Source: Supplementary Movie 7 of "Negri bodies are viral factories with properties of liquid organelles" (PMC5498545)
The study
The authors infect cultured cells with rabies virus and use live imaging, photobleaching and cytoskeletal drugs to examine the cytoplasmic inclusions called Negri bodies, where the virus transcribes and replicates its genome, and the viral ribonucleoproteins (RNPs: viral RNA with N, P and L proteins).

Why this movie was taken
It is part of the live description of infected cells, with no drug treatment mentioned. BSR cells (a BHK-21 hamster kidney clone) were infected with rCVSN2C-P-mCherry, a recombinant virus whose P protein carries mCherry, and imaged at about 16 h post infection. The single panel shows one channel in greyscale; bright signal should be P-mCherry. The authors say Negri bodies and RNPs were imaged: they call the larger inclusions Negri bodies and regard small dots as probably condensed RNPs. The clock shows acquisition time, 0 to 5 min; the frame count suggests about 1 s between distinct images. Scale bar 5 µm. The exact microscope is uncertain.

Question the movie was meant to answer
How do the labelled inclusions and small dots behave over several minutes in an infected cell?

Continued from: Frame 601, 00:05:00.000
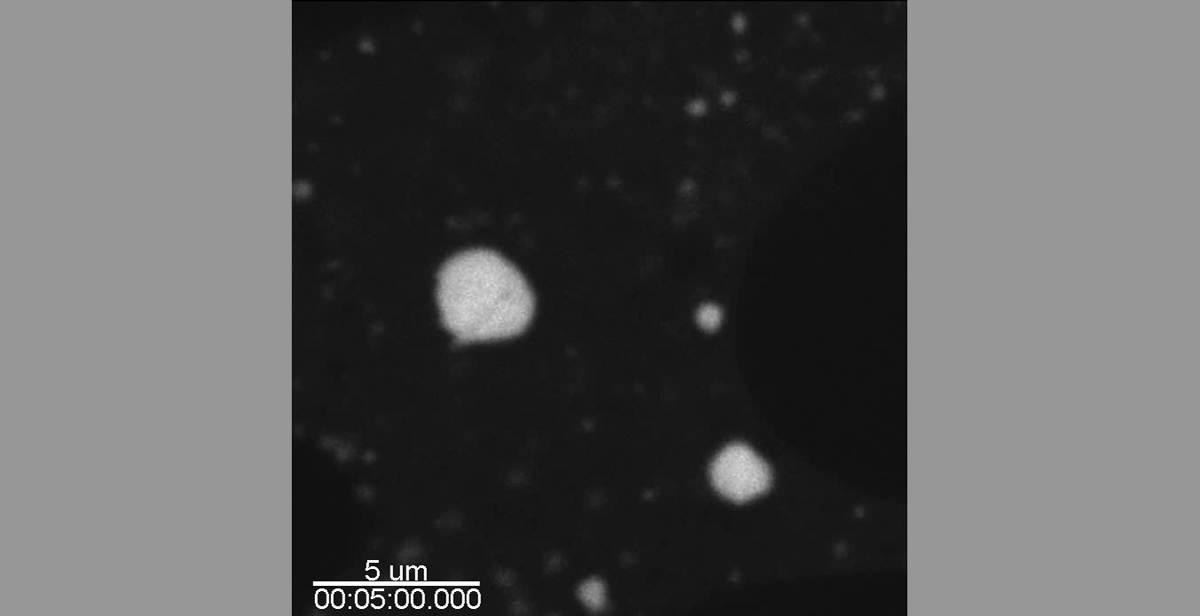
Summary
Rabies virus concentrates P, N, L and viral RNA in Negri bodies, where it transcribes and replicates its genome; P-mCherry marks these factories and probably the condensed RNPs around them. In this cell, one body about 3 µm across and one just under 2 µm beside the nucleus persist for five minutes, repeatedly deforming and rounding up like soft, probably liquid-like material. Both also give off thin P-containing threads or rods. The large body puts out a 3.5 µm thread at 8 to 10 s and a rod that detaches at 89 to 91 s; the nuclear-side body shows a thread at 55 s, a brief point at 74 to 75 s, a rod that leaves at 127 to 129 s, and a short tip at 255 s. A P-poor seam is clear in the large body by 86 to 88 s; it opens at the surface at 99 to 102 s, closes into an internal pocket at 103 to 124 s, narrows, and is still visible at 300 s. Small inclusions stretch and compact, notably at 152 to 166 s and 230 to 235 s. Most dots jiggle or leave focus, but some move fast.

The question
The movie answers much of it. The Negri bodies are long-lived and deform reversibly: compare 0, 61, 121, 196 and 300 s, plus the notch that seals between 102 and 103 s. The large body wanders little more than a micrometre, but the nuclear-side one ranges nearly 3 µm. This supports a fluid character without proving it, since soft elastic material could also recover and no internal mixing is measured. Two small inclusions may fuse at 181 to 191 s. The best evidence for RNP release is the two sequences in which a rod rises from a body, lengthens, separates and moves off at roughly 0.5 to 1.4 µm per second (89 to 91 s and 127 to 129 s). Ejection of rabies RNPs followed by microtubule transport is reported in other work (PMC9767369). Here the cargo carries only a P label, so its RNA content is inferred, and a faint dot already lay beside the nuclear-side body at 126 s. Directed movement is most convincing at 249 to 251 s, when a particle probably covers more than 2 µm in a second. Uptake is only suggested, by a dot that touches the nuclear-side body at 117 s and vanishes.

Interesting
First, release starts as an attached thread rather than a budding sphere. Purified rabies nucleocapsids bind P yet are excluded from P condensates (PMC9767369), so a finished RNP may become less miscible with the factory and be drawn out by a motor. I am fairly confident of the detachment, less so of this cause. Imaging labelled viral RNA, P and microtubules every 0.1 s, with nocodazole or motor inhibitors, would separate expulsion from pulling.

Second, the large body keeps a P-poor crease for over three minutes while other dents fill, and a pocket slides along it. A membrane tubule, vesicle or cytoskeletal bundle may be embedded; a stable surface fold could look alike. In another movie of this study a round P-free bubble crosses a Negri body, and P-free structures lie beside inclusions here, so an organelle is plausible. Membrane labels or correlative electron microscopy would test this.

Third, the 89 to 91 s rod and the 300 s point lie roughly in line with the crease. One track might crease the body and guide release. My confidence is low, with so few events. Tubulin labelling during ejection would show whether threads leave where a microtubule meets the body.

